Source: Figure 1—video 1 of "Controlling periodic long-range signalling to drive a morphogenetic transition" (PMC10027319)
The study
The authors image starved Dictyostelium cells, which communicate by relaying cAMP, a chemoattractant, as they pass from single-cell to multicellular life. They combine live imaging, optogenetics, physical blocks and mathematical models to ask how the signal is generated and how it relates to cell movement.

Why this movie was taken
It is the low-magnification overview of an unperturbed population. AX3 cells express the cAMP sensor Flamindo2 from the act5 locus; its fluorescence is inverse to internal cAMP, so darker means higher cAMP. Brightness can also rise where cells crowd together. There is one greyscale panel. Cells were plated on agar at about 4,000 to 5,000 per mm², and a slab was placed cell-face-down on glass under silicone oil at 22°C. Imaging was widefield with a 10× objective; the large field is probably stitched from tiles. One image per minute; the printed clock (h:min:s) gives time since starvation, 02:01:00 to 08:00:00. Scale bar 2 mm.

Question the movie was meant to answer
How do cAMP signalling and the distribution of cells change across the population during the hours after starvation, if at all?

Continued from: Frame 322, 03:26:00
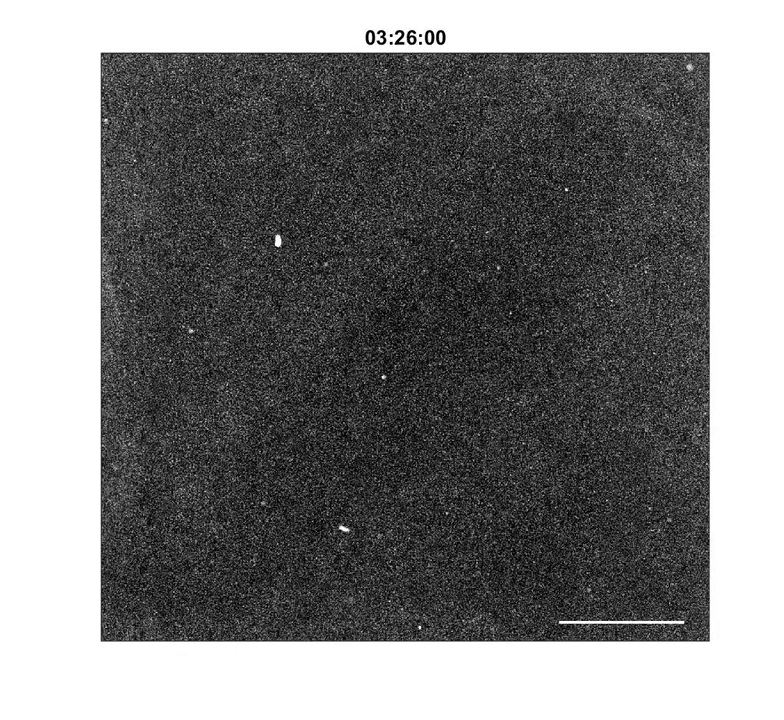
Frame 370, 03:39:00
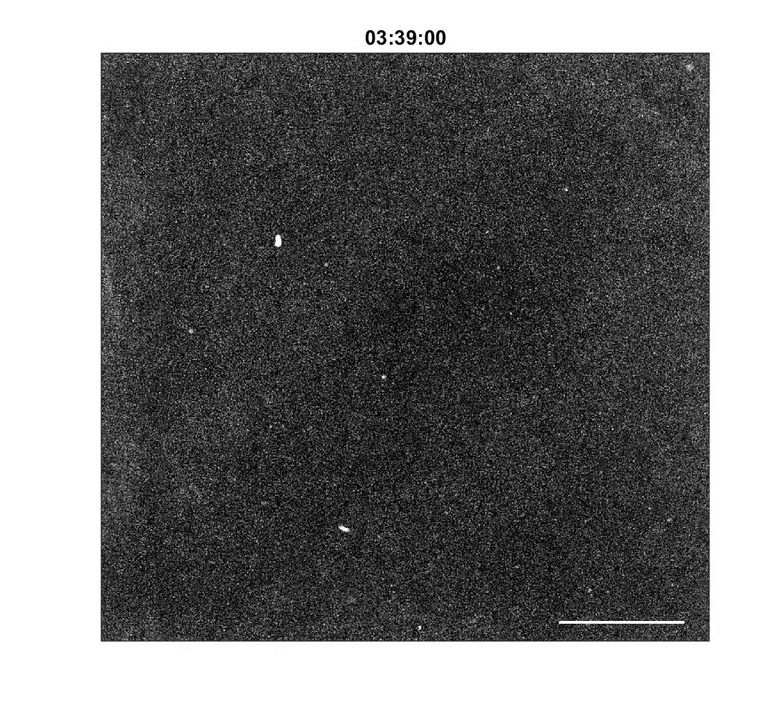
Groups of amoebae have begun to relay cAMP, faintly and in one part of the lawn. Near one margin a patch of cells covering about 2 mm² dims by about 4% at 03:29 to 03:31 and then recovers, as Flamindo2 should when cAMP rises and falls again. The same area dims once more at 03:37 to 03:38, by about 5–6%, now over roughly twice the area and along a strip of the margin. A change that is confined to one region, reverses within about three minutes and returns after eight is not illumination or bleaching; eight minutes is also the interval of early waves in other *Dictyostelium* populations (PMC6478855).

The patch dims almost at once over about a millimetre, so no clear front can be followed, and the source may lie in or beyond the margin. Probably these cells are the first to have enough cAR1 and ACA to amplify a neighbour's release, while most of the lawn does not yet follow. The grain remains even, so cells have not collected around any source.

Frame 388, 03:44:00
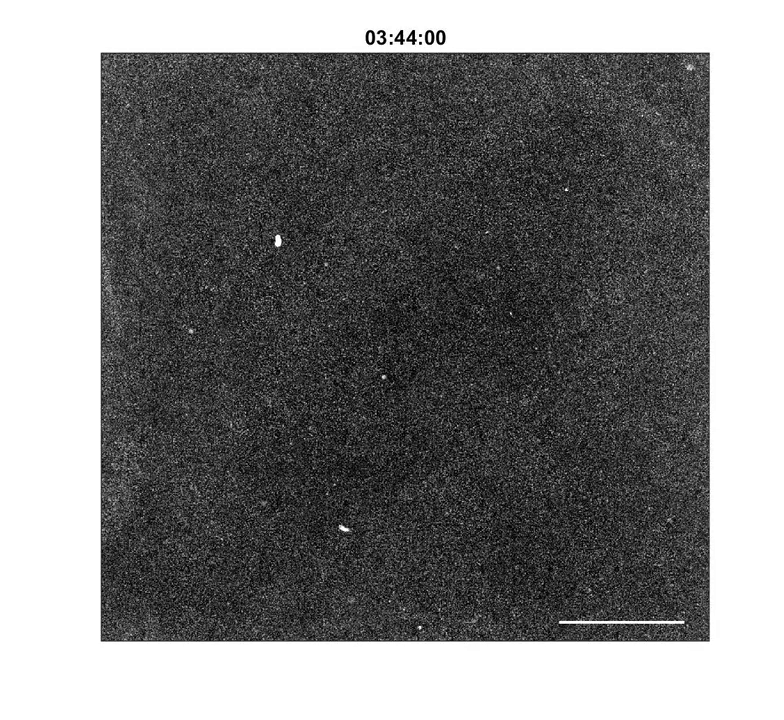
The amoebae near the margin are starting another weak cAMP pulse, about eight minutes after the last. After two quieter minutes, cells beside that margin begin to dim at 03:43, and by 03:44 scattered patches between it and the largest bright clump, and others in the middle of the lawn, dim slightly too. The patches are separate and ragged, which suggests that more cells can now respond but that many neighbours still fail to pass the signal on.

The step of about 10% in brightness at 03:40 covers the whole field at once. It explains why cells around the largest clump look brighter after 03:39 and should not be read as falling cAMP. The grain stays even, without streams or clusters, so these early pulses have not moved cells noticeably.

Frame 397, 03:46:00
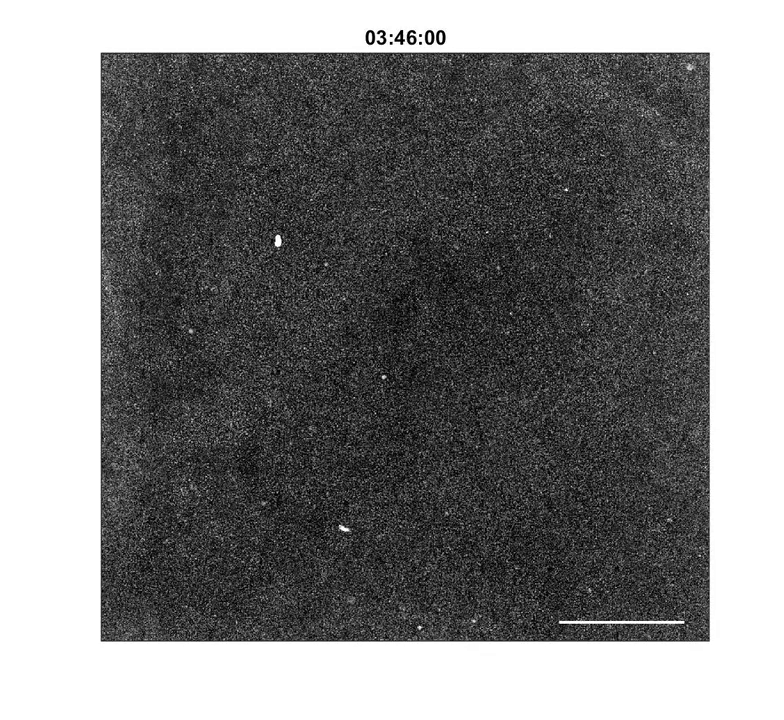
The amoebae are passing a weak but extensive cAMP pulse inward from the margin, the third at about eight-minute intervals. By 03:46 the cells form a faint dark band between the largest bright clump and the nearby margin, dimmed by roughly 7–12% and covering several square millimetres. The band continues as darker patches toward the second clump. Dimming begins at the margin at about 03:44 and reaches cells roughly a millimetre inside by 03:46, about 0.5–0.7 mm per minute, faster than any amoeba crawls, so a signal and not the cells is moving.

This is what relay would produce: Flamindo2 dims where cAR1 drives ACA, then brightens as cells adapt and internal cAMP falls. Each pulse so far has been deeper and wider than the last, probably because more cells are becoming excitable. Contrast is still low and the front is ragged, so many cells probably respond weakly or out of step. The grain remains even, and gathering has not visibly begun.

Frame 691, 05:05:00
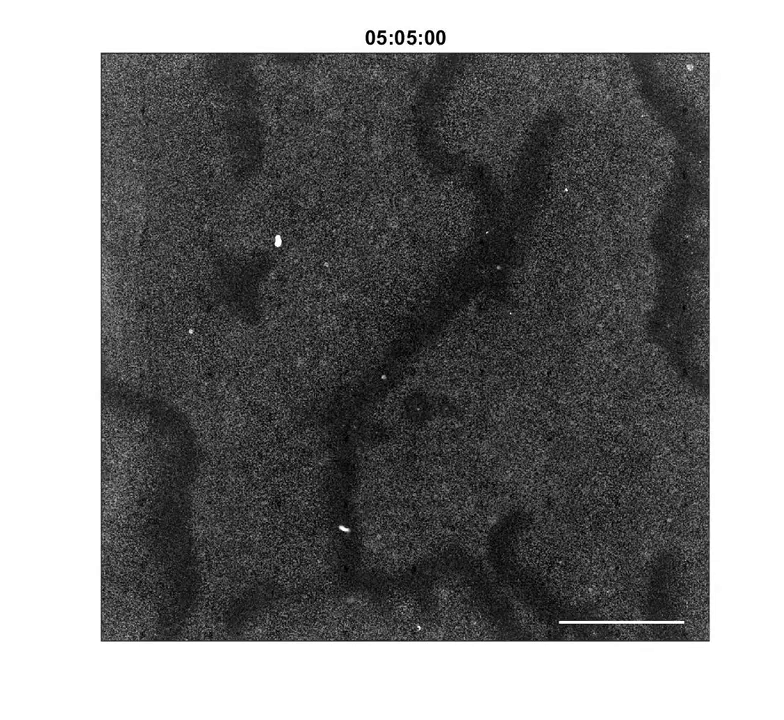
The amoebae now run a strong, population-wide cAMP relay that has organised itself into rotating centres. Since 03:46 the ragged patches of dimming have deepened and joined into long bands, and the interval between pulses has shortened from about 7.5 to 6 minutes, as expected if cAR1 and ACA continue to build up. The bands cross the lawn at roughly 0.4–0.5 mm per minute, far faster than amoebae crawl, and the cells behind each one brighten within a few minutes as adaptation shuts ACA off.

Many fronts are broken, and their free ends have become pivots. A first pair of centres, about 1.5 mm apart and turning in opposite directions, is established by about 04:20; one sits at the largest inert clump, which may have pinned it. By 05:01 dimming circles eleven fixed points, once about every six minutes, although the arms are still too short and broad to look like spirals. Near one margin, dark patches widen into an arc between 05:02 and 05:05; they enter from the field's edge, so their source may lie outside it. Where opposing fronts meet they disappear, probably because the cells on both sides are refractory.

The grain remains even, so gathering has not clearly begun.

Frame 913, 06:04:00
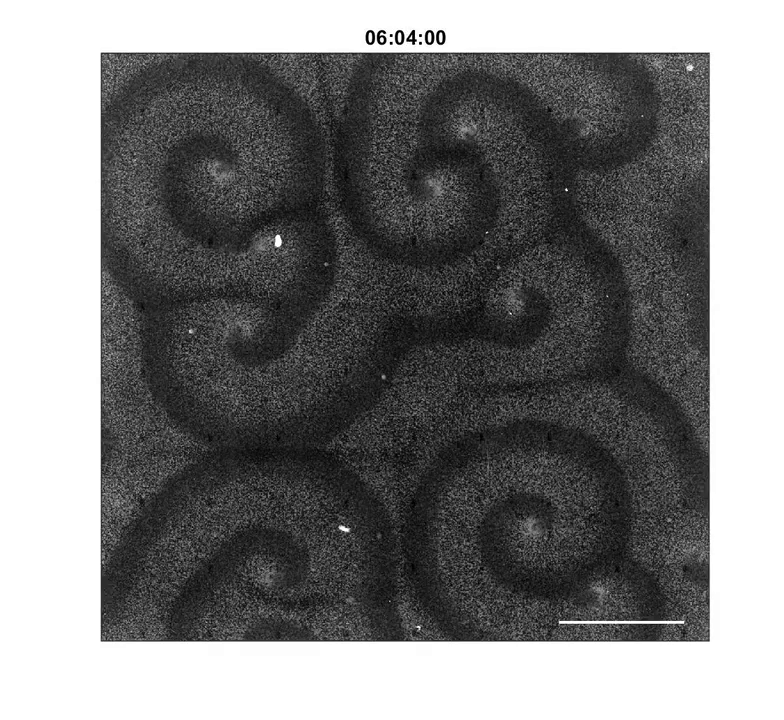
The amoebae now pace the whole lawn with eleven rotating spirals, one of them at the edge of the field. They occupy the same points around which dimming circled at 05:01: the arms have lengthened and wound up while the pivots moved little. Five turn one way and six the other. Each spiral re-excites its own surroundings without needing a pacemaker cell, and the turn has quickened from about six to just under four minutes. Successive bands lie about 1.3–1.4 mm apart, so the waves travel at about 0.35 mm per minute, slower than at 05:05, probably because cells meet each pulse before fully recovering. Fronts annihilate along thin boundaries between neighbouring spirals, dividing the lawn into territories.

The cells have begun to gather at the centres. Averaged over the wave cycle, brightness there becomes noticeable from about 05:30 and is roughly 25–60% above its earlier level by 06:00 at all but the centre beside the largest clump, probably too much for low cAMP alone, so it fits crowding by inward chemotaxis. The grain elsewhere remains fairly even, without clear streams or mounds, so signalling has organised well ahead of large-scale cell redistribution.

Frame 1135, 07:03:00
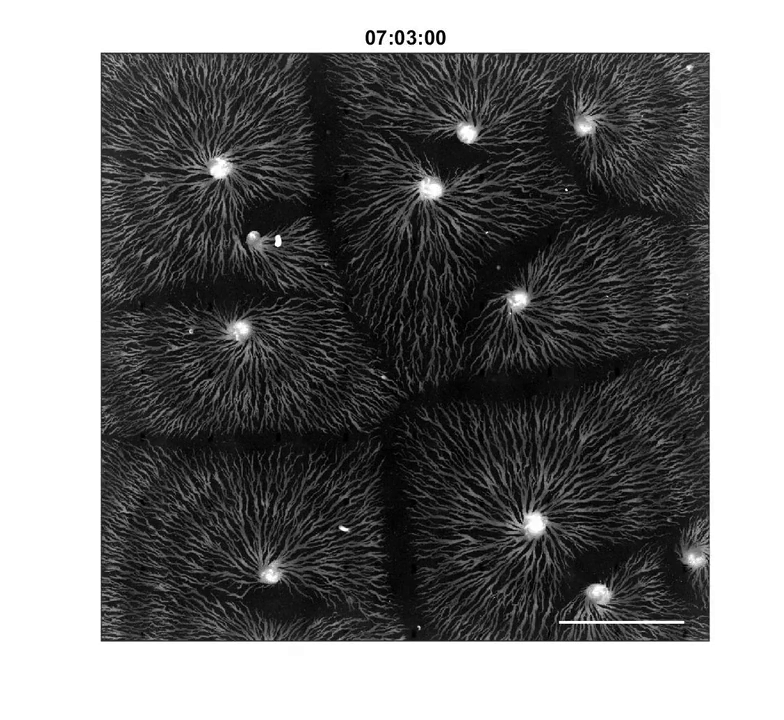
The amoebae have now turned their signalling pattern into an aggregation pattern. They crawl in branching streams that converge on eleven bright mounds, one at each spiral centre of 06:04, which supports reading those early bright patches as crowding. Fine radial chains of cells appear first, by about 06:20 to 06:30, and lengthen into streams. Dark corridors, about half a millimetre wide, persist through the wave cycle, so they are ground emptied of cells rather than high cAMP. They broadly follow the boundaries where waves annihilated and cells left in opposite directions. Clearing half that width within an hour is consistent with amoeboid crawling.

Streams probably sharpen because crowded cells relay cAMP strongly, recruiting neighbours, while adhesion holds them together. The small mound beside the largest clump draws on a tiny territory, so it has probably received few cells.

Signalling continues and quickens. Arcs of dimming still travel outward along the streams, about 0.7–0.8 mm apart, every 3.2 minutes and at roughly 0.2 mm per minute. Inside the mounds the dim sector turns at the same rate, so the waves rotate there, and in the mounds followed the direction is that of the spiral that founded them. In other populations the interval also shortens from about eight to two or three minutes during aggregation (PMC6478855).

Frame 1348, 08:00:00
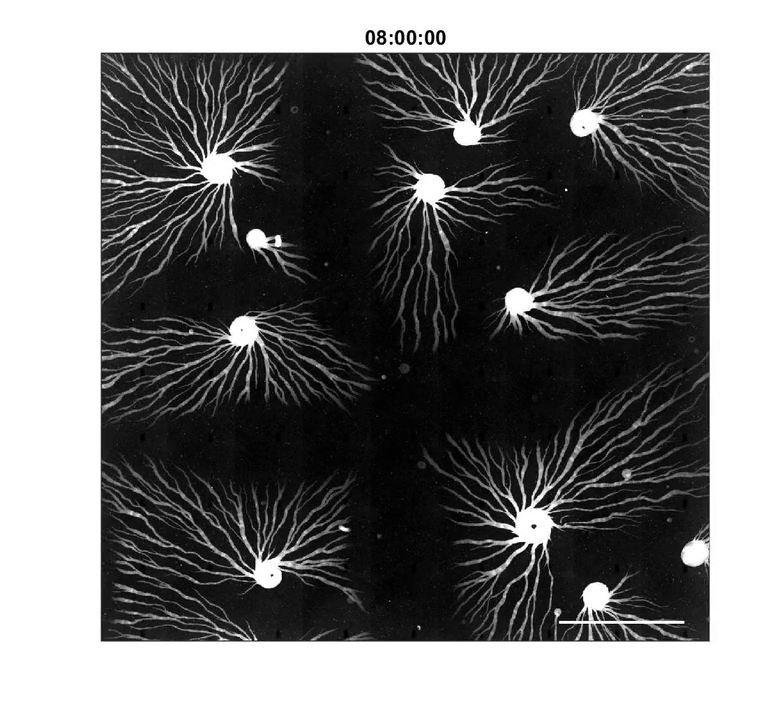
The amoebae are now emptying the lawn into eleven fixed aggregates, and recruitment is well advanced but unfinished. Since 07:03 the many fine streams have coarsened into fewer, thicker trunks, probably because neighbouring streams attract each other through relayed cAMP and then adhere. The mounds have grown, the largest to about 0.6 mm across, without visibly shifting or merging, so the centres set by the spirals still determine where each group forms. Corridors have widened as the outer stream ends moved inward: one went from about 0.5 to 1.5 mm, or roughly 9 µm per minute at each edge, a normal crawling speed. One mound is cut off by the edge of the field, so its supply cannot be judged.

Relay continues along the streams. Until about 07:40 bands of dimming still run outward, against the cells, roughly every three minutes. After that they are faint, slow ripples about 0.3 mm apart, at about 0.1 mm per minute, near the larger mounds; outward travel marks them as signal rather than clumps of incoming cells. Waves also kept turning inside mounds to about 07:20, after which saturation hides them.

A tiny dark spot opens in the centre of the largest mound at 07:53 and grows, and fainter ones follow in two others. It could be a hollow core, but it appears only inside the most saturated part, so an intensity overflow is at least as likely.

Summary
Starving amoebae relay cAMP: cAR1 and ACA are known to amplify each pulse, then adaptation and phosphodiesterase end it, leaving cells briefly refractory. The lawn stayed even and silent for well over an hour; its twenty-minute brightness steps are image rescaling. From 03:29 cells near one margin dimmed by about 4% and recovered, and the pulse returned at 03:37 and 03:45, deeper and wider each time. Pulses then spread through the lawn about every 7.5 minutes and joined into broken fronts travelling at 0.4–0.5 mm per minute. Free ends of fronts became pivots: a first pair by about 04:20, eleven by 05:01. These wound into spirals, five turning one way and six the other, with a period just under 4 minutes at 06:04. Cells crowded at the centres from about 05:30, formed radial chains by 06:20–06:30, and by 07:03 streamed into eleven mounds on the same sites. By 08:00 thicker streams fed these mounds across widening empty corridors, while faint waves still ran outward. Signalling therefore organised first, and cells then gathered around the centres it had set.

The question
The movie clearly shows both signalling and cell distribution changing, in that order. cAMP goes from no detectable relay (to about 03:26) through local pulses (03:29–03:46) and broken fronts to rotating centres (05:01) and spirals (06:04). Cells go from even (05:05) through central crowding (05:30–06:04) to streams and mounds (07:03, 08:00). All eleven aggregates form where dimming already circled about half an hour before crowding was clear. Two parts stay open: single-cell pulses before 03:29 would be hidden here, and mounds saturate, so signalling inside them is followed only to about 07:20. The order fits waves guiding movement, but an unperturbed movie cannot prove causation.

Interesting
1. Pulses quicken steadily from about 8 to 3 minutes, while waves slow from 0.47 mm per minute at 05:00 to about 0.2 at 07:00. The fall from 7.5 to 6 minutes accompanies the first pivots, so spirals replacing slower sources cannot explain all of it; most of the quickening comes after all eleven spirals exist. Rising excitability and re-excitation before full recovery probably both contribute. Other populations show a similar shortening (PMC6478855). The quickening is certain, its cause is not. Test: start a spiral optogenetically in younger and older lawns.

2. The largest mound's dark spot opens only at 07:53 and then grows. In a companion close-up of another aggregate, a hollow centre does the opposite, shrinking and closing as the mound forms. I therefore suspect intensity overflow more than a cavity, but cannot exclude one. Test: confocal imaging with a cAMP-insensitive label and unsaturated exposure.

3. Four neighbouring pairs of centres, 1.3–1.6 mm apart, turn in opposite directions, as the two ends of one broken front should. The closest pair, 1.0 mm apart, turns in the same direction, so those two cannot be such ends. Shared fronts may explain some close mounds but not all. One of the first pivots sits at the largest inert clump, so an obstacle may help to pin a spiral; this is tentative. Test: place small inert beads and ask whether pivots form there more often.

